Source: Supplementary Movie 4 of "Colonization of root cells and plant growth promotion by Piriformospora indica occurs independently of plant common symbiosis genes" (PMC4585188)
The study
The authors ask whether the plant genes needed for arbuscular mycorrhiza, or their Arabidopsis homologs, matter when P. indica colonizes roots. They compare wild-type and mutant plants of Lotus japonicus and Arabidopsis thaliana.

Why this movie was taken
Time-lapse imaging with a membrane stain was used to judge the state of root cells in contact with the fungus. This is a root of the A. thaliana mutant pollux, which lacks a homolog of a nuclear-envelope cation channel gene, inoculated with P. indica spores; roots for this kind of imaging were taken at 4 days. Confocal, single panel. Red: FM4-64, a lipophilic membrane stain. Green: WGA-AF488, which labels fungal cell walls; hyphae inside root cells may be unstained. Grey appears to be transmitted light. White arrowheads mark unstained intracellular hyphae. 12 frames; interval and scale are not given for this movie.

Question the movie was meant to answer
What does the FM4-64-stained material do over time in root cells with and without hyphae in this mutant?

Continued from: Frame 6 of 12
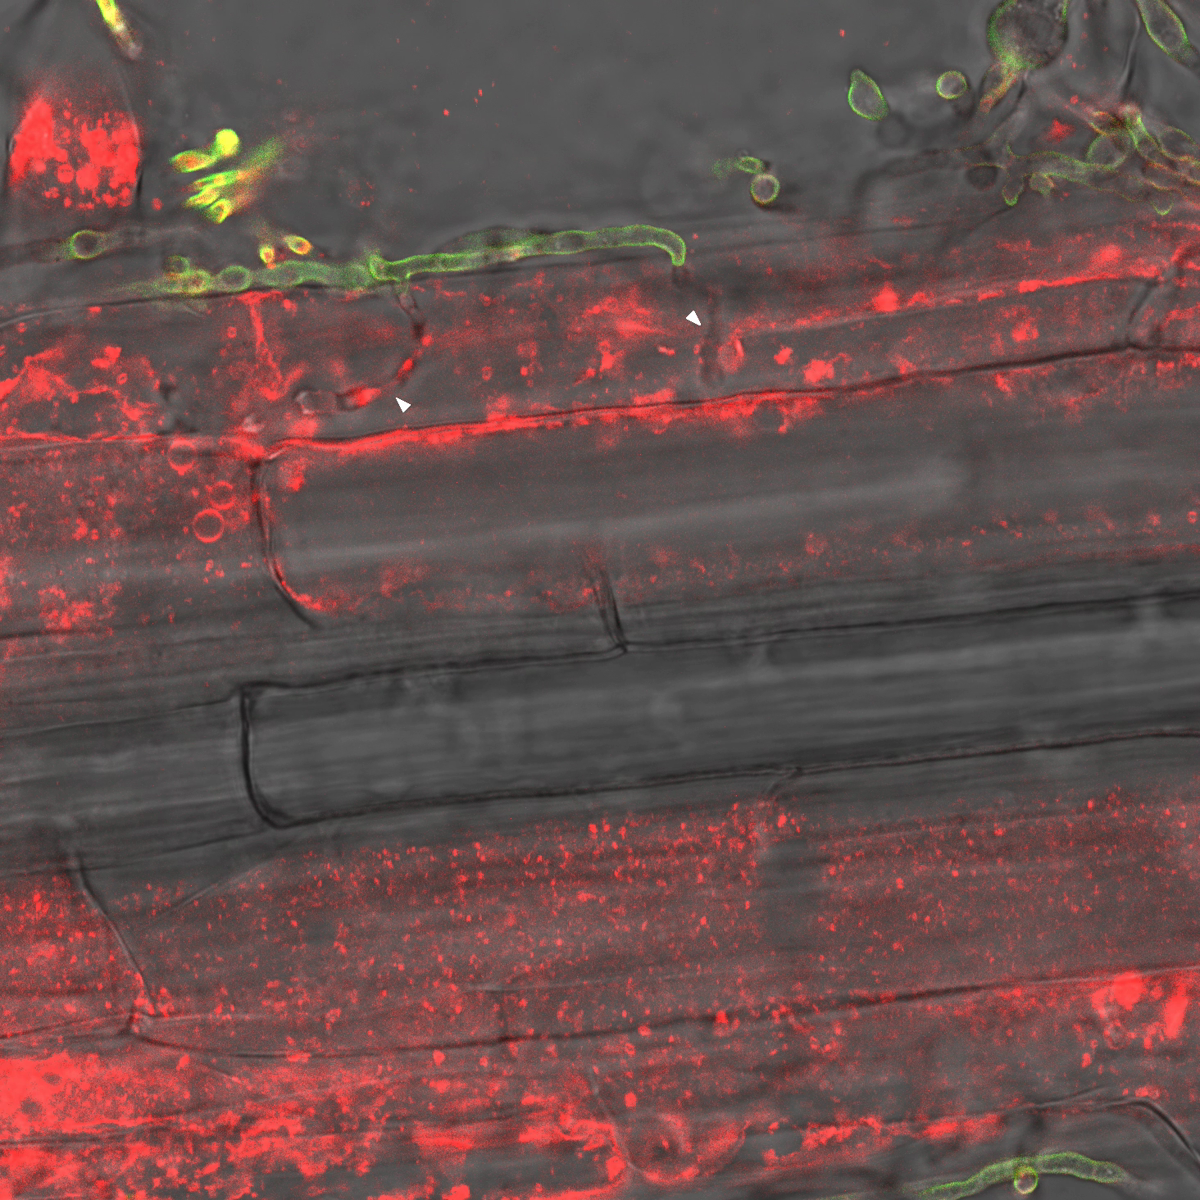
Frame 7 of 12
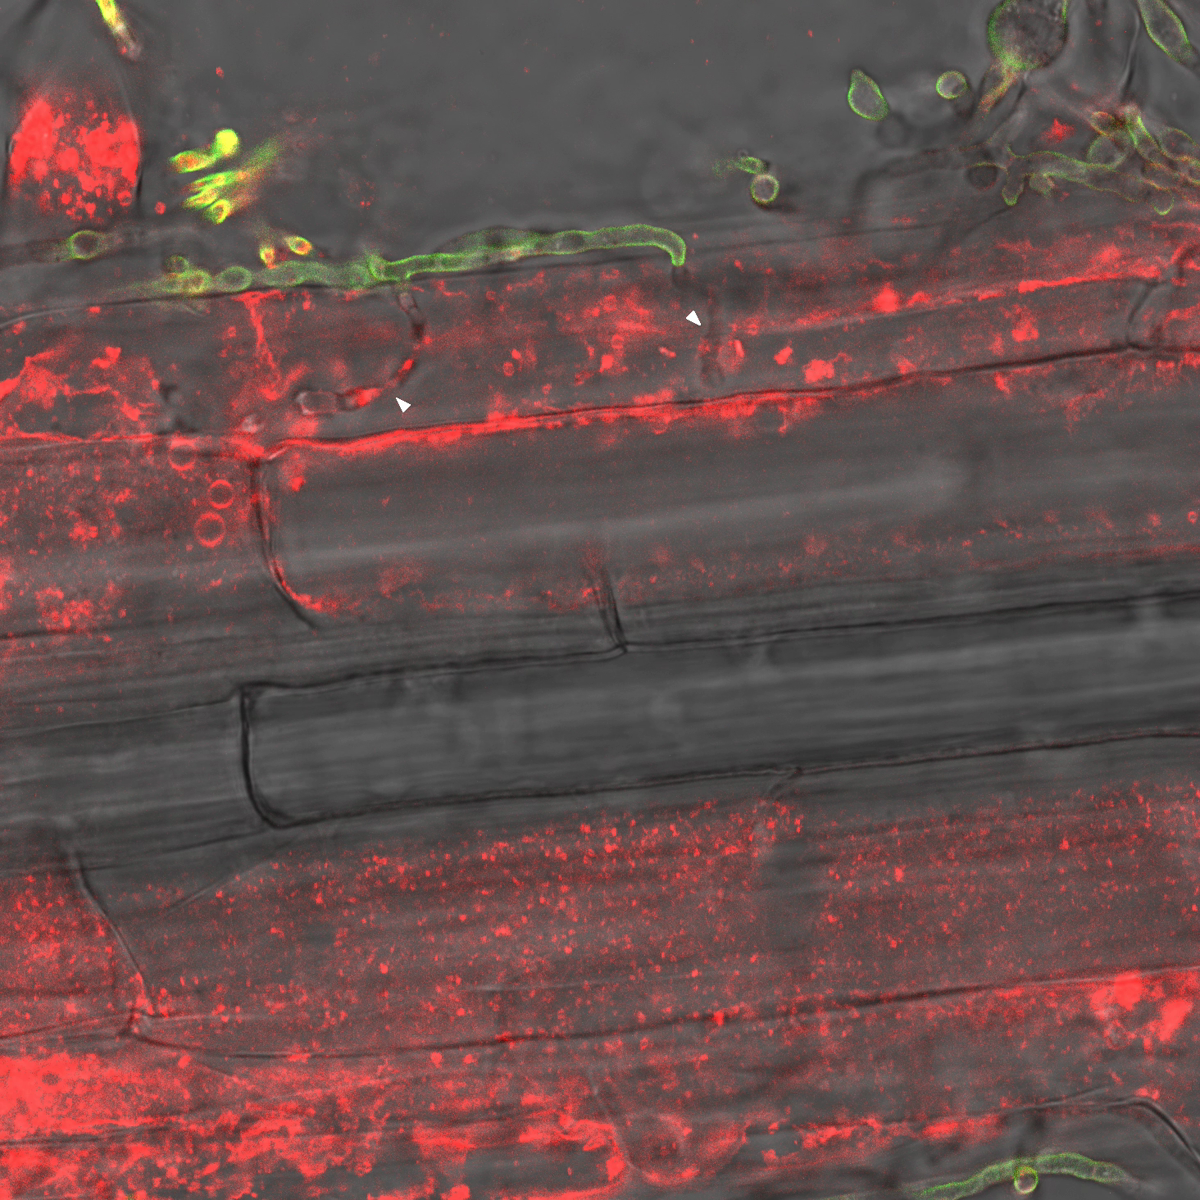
The far-side cells redistribute their small membrane compartments for a sixth interval. The unstained patch by the cross wall stays clear, and one bright FM4-64 body on the lengthwise wall holds its place, but the loose cluster of bodies just beyond it has largely broken up. The stationary body is therefore probably tethered or wedged in thin cortical cytoplasm, though depth changes could also remove bodies from view.

The invaded cell keeps its vesicles moving too. Between the hyphae a ring and a compact body now lie close together where they were well apart, a larger ring sits just above the main clump, and another ring has become distinct beyond the right hypha. Fewer than four in ten spots between the hyphae keep their site, so mobility there is much like that on the far side. The protruding surface cell has also regrouped its vesicles.

Around both hyphae, the strand, wall lining and large clumps stay fixed. In the unmarked cell beneath, the paired rings move slightly apart among shifting puncta. Neither hypha visibly advances. Fixed masses and mobile vesicles thus share one cell, so the still masses alone do not mark it as dead.

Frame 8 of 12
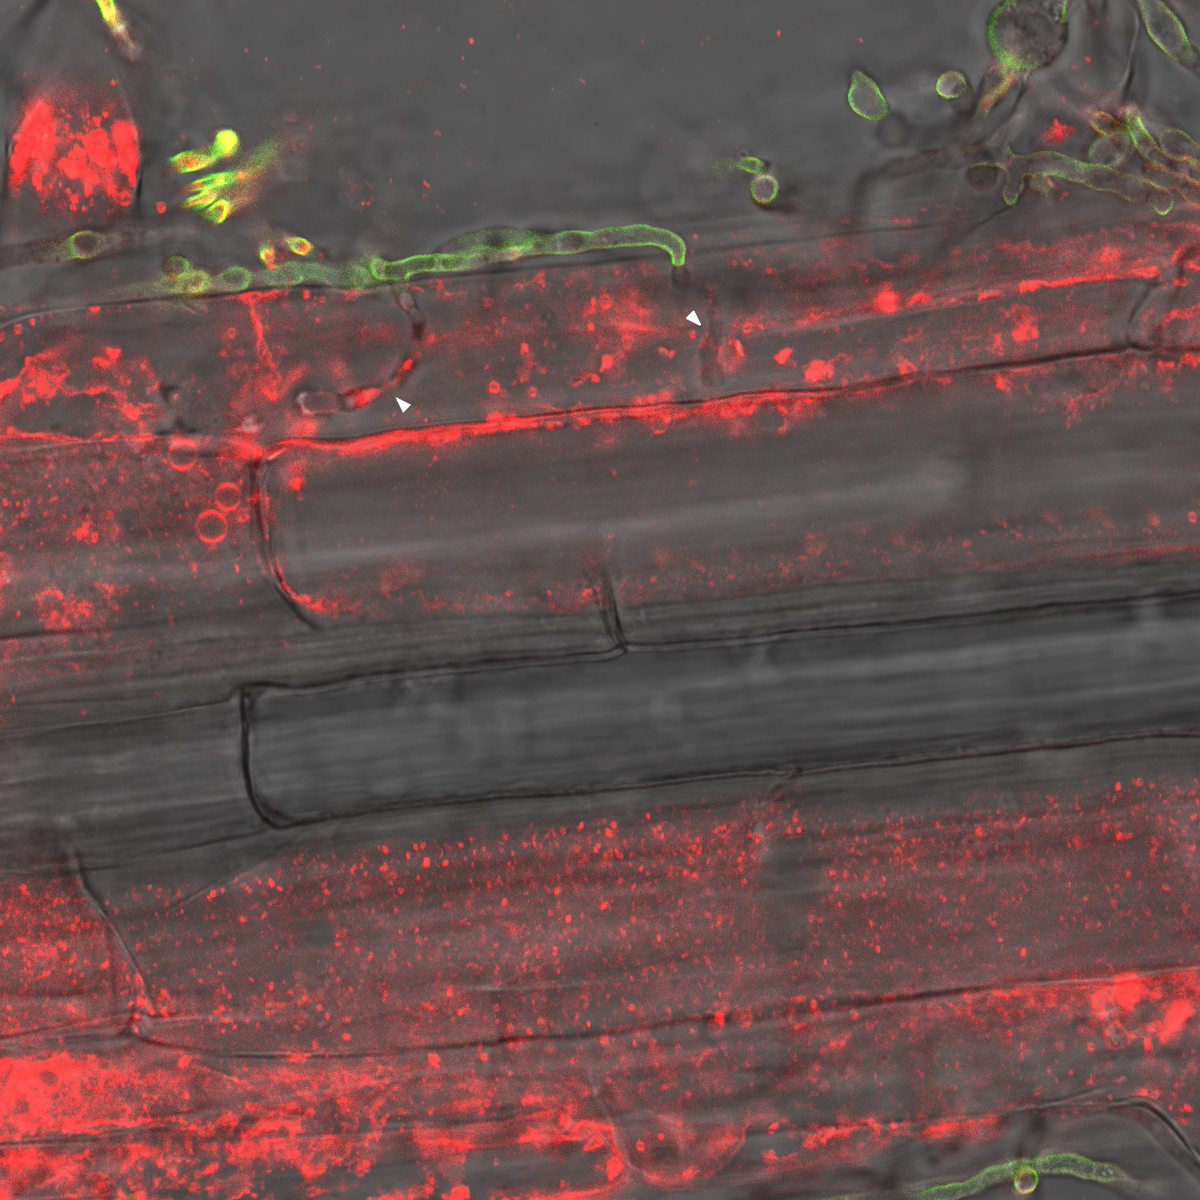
The invaded cell again carries small membrane bodies to new sites. Between the hyphae a ring-like FM4-64 vesicle and a second, smaller ring now lie nearer the inner wall, and a large ring has come into view toward the outer wall. Far-side puncta redistribute for a seventh interval around the same clear patch and wall-held body, so comparable mobility continues on both sides of the root.

The protruding surface cell moves larger masses as well. A round body that lay in the paler gap between its stained masses has given way to an irregular mass reaching toward the base of the cell. Cytoplasm flowing around a vacuole would probably do this, though rotation through the optical section is possible. Size alone therefore need not keep membrane masses still, and the fixed clumps in the invaded layer may be anchored or lie in quieter cytoplasm.

The strand, wall lining and large clumps hold position, and neither hypha visibly advances. In the unmarked cell beneath, the paired rings have drawn closer but remain separate, so there is no sign of fusion. Movement beside the hyphae favours a living host cell, although the fixed masses could be an early sign of local decline.

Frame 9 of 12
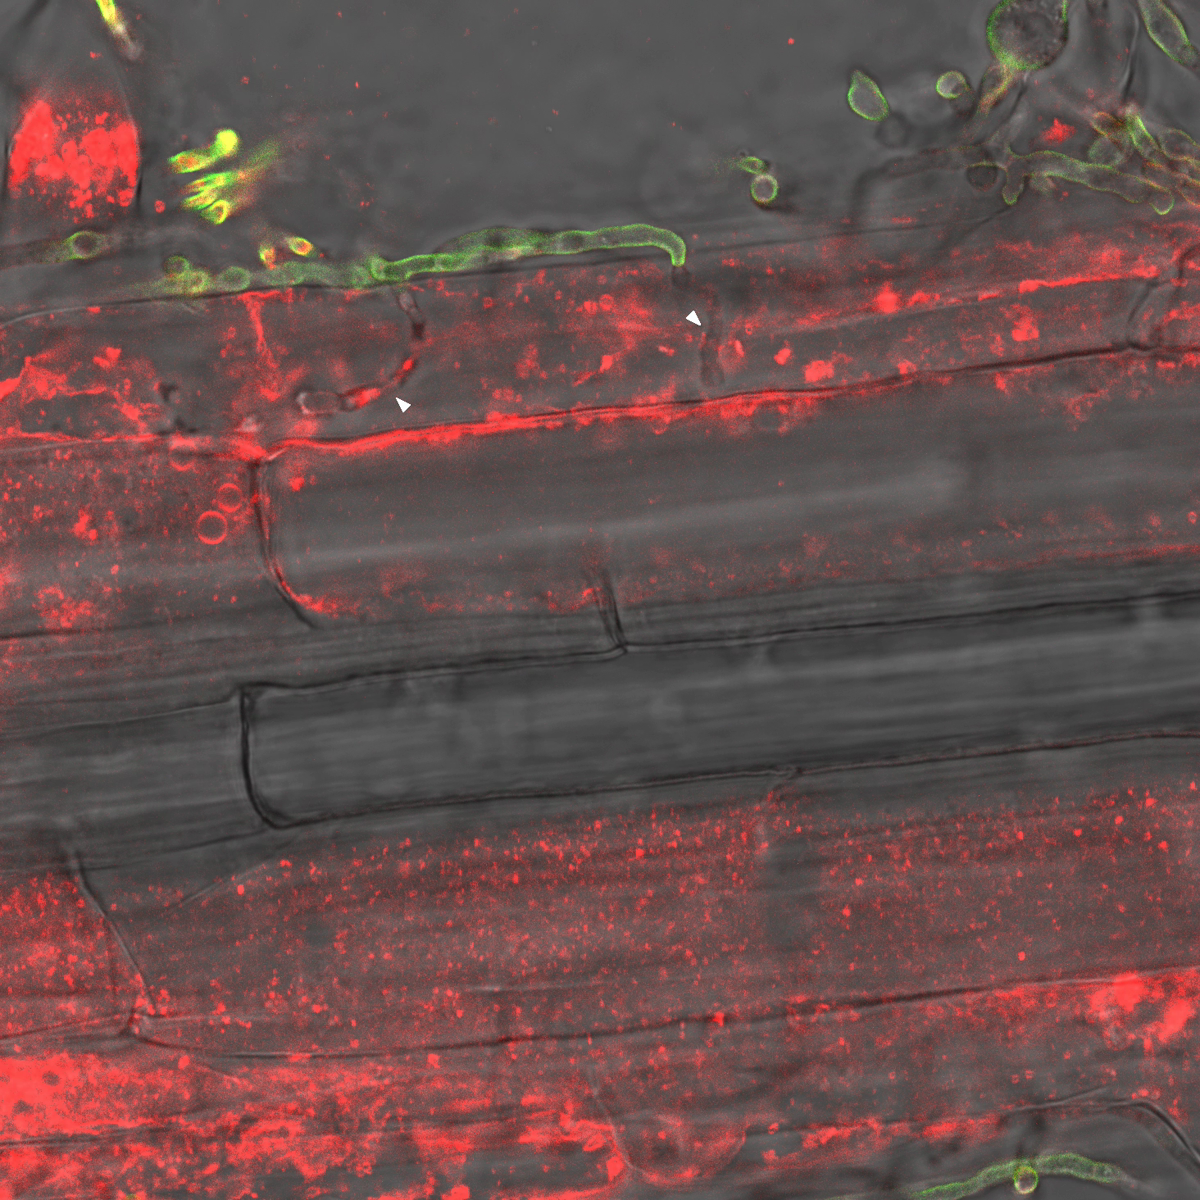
The far-side cells redistribute their small membrane compartments for an eighth interval without gathering them into larger clumps. FM4-64 puncta take up a new pattern at similar density, while the clear patch and the bright body on the lengthwise wall stay put. Steady mixing without aggregation is what living cytoplasm should show, although diffusion of separate particles would look similar at this sampling.

The protruding surface cell has drawn its contents into a more continuous mass, partly closing the paler gap, probably as cytoplasm shifts around a vacuole, though rotation through the optical section remains possible.

Between the hyphae, the two rings near the inner wall are gone and a pair of small bodies lies beside that wall at another point, while the large ring toward the outer wall stays. Some vesicles therefore pause while others move on, as in stop-and-go traffic, or leave the optical section. The strand, wall lining and large clumps are again in place. In the unmarked cell beneath, the two clear rings keep their spacing, but the fine puncta around them have changed places, so that cell is not still either.

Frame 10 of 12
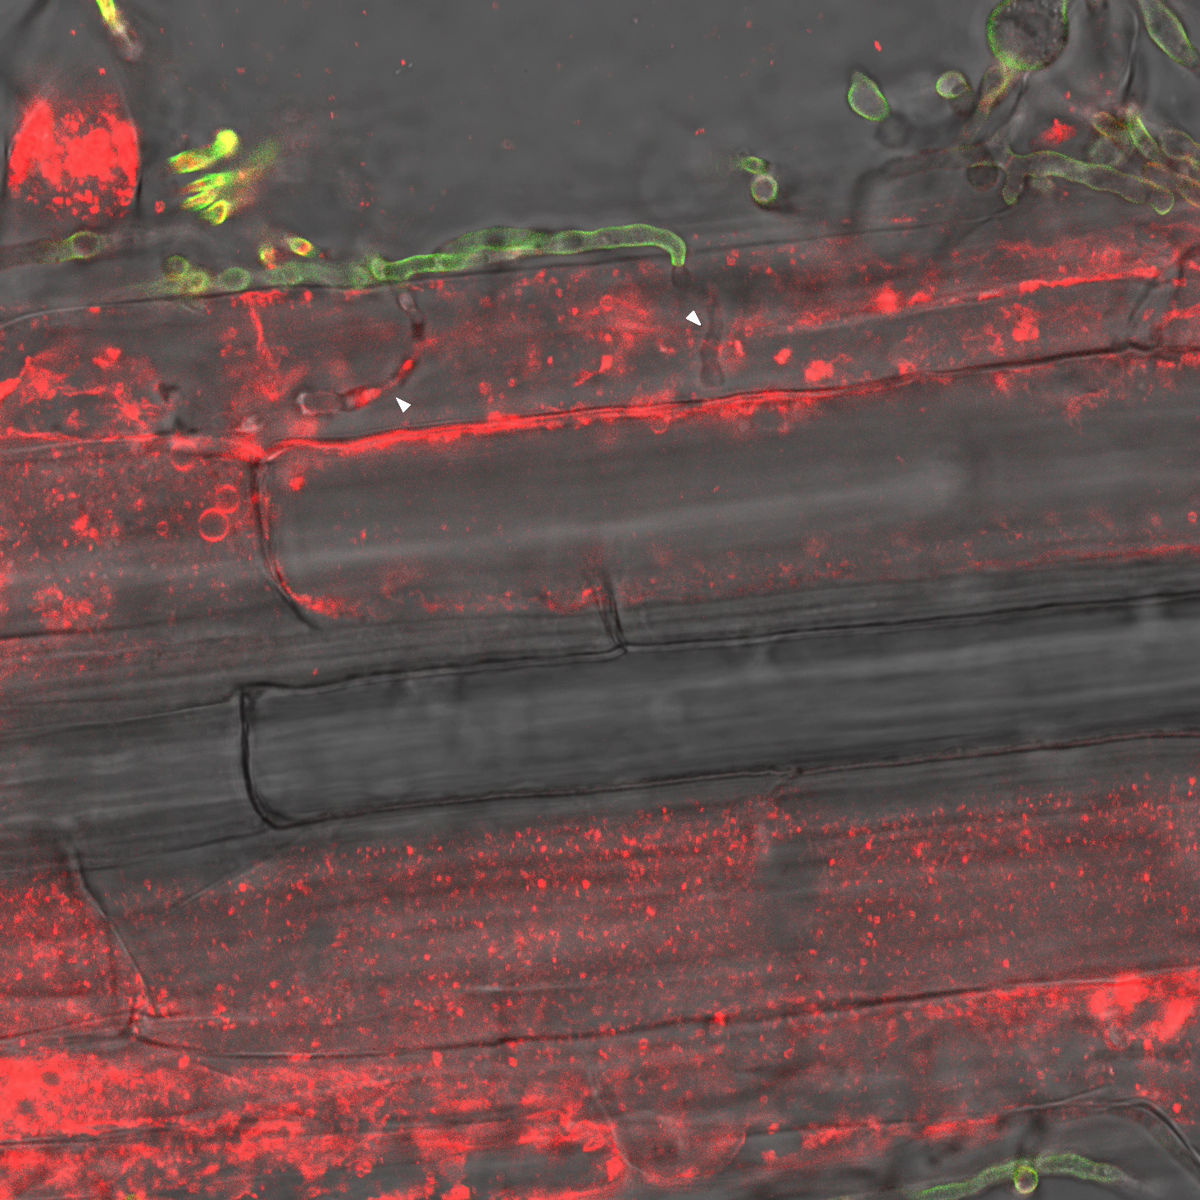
The far-side cells mix their small membrane compartments for a ninth interval, and their FM4-64 puncta stay separate and about as bright as before. The clear patch and the wall-held body stay put. The broad stained masses in the outermost far-side cells alter their internal gaps only a little, so fixed coarse material is not peculiar to the layer with the marked hyphae. The protruding surface cell has closed more of its paler gap, continuing the reshaping of its contents.

Between the hyphae turnover is brisk: the pair of small bodies at the inner wall has separated or gone, compact bodies lie at new points nearer the middle of the cell, and another sits above the main clump. Only about a third of spots keep their site, as on the far side. The strand, wall lining and large clumps hold position, and neither hypha visibly advances.

In the unmarked cell beneath, the paired rings now nearly touch but remain two outlines, and a small ring is clearer nearby. Their spacing has both narrowed and widened before, so this fits vesicles jostling or changing depth rather than docking before fusion.

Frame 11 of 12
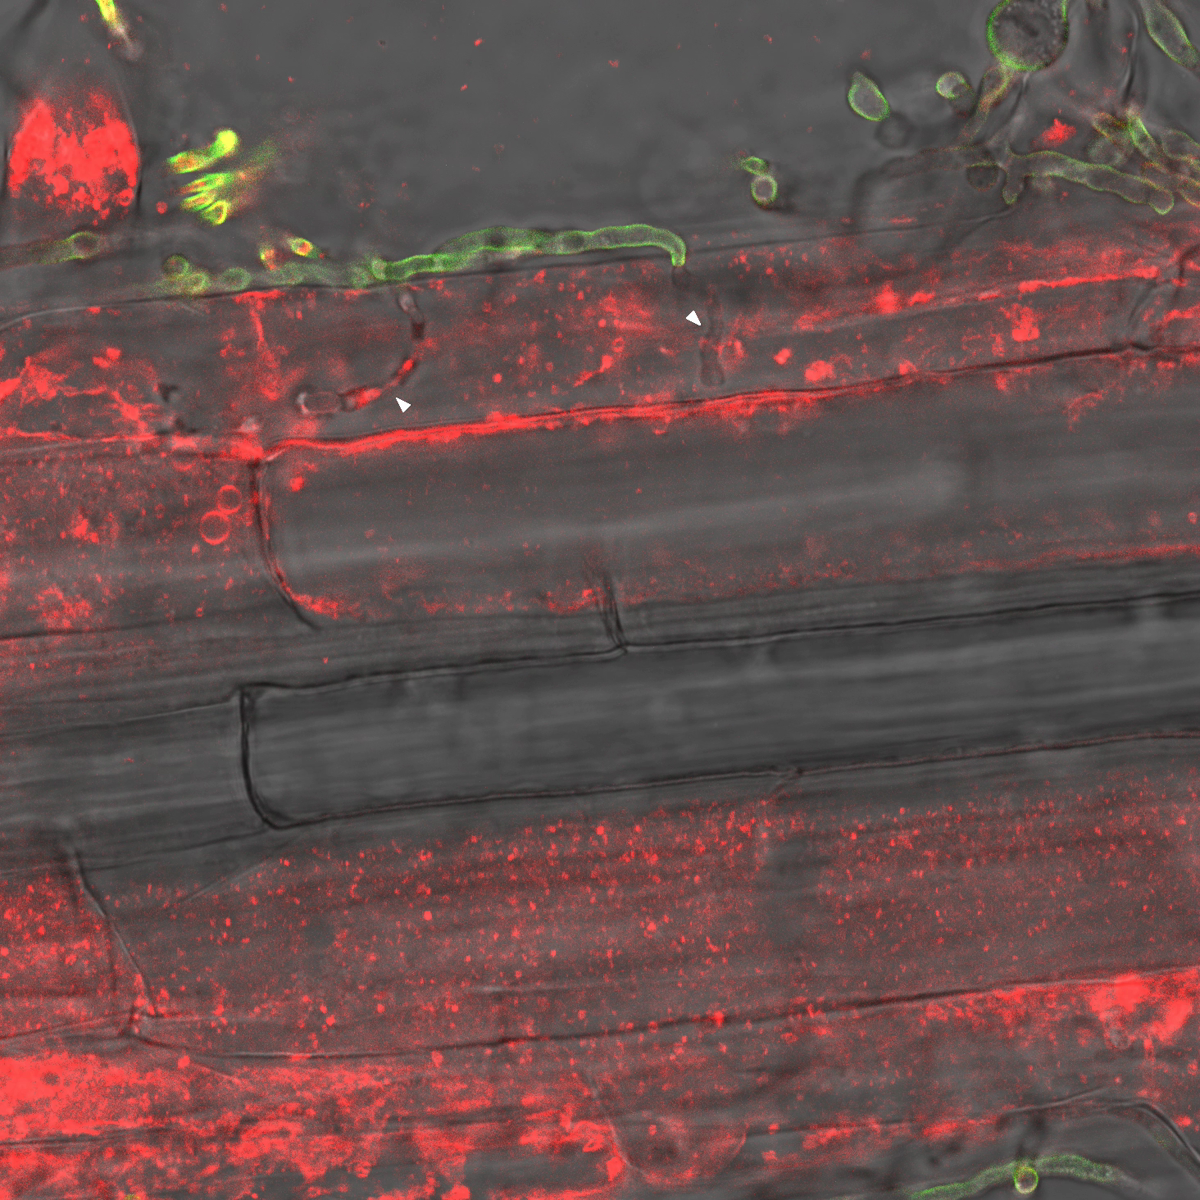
The far-side cells rearrange their small membrane compartments for a tenth interval. FM4-64 puncta take new positions around the same clear patch, and a few bodies now gather against the lengthwise wall near the stationary bright one. Such small clusters have formed and dispersed there before, so this is probably transient crowding in thin cortical cytoplasm rather than lasting aggregation.

The invaded cell keeps exchanging its vesicles: a bright compact body now lies closer to the left hypha, others lie at new points nearby, and a ring has appeared just above the main clump. The large ring toward the outer wall is still there, so a few vesicles are held while most change place. The protruding surface cell reshapes the lower edge of its stained mass again.

The strand, wall lining and large clumps stay fixed, and neither hypha visibly advances. In the unmarked cell beneath, the paired rings tilt slightly but remain two outlines in contact, while the small ring nearby has faded, probably because it drifted out of the optical section. The invaded cell therefore continues to look active around its fixed masses, as a living cell would, without a direct test of viability.

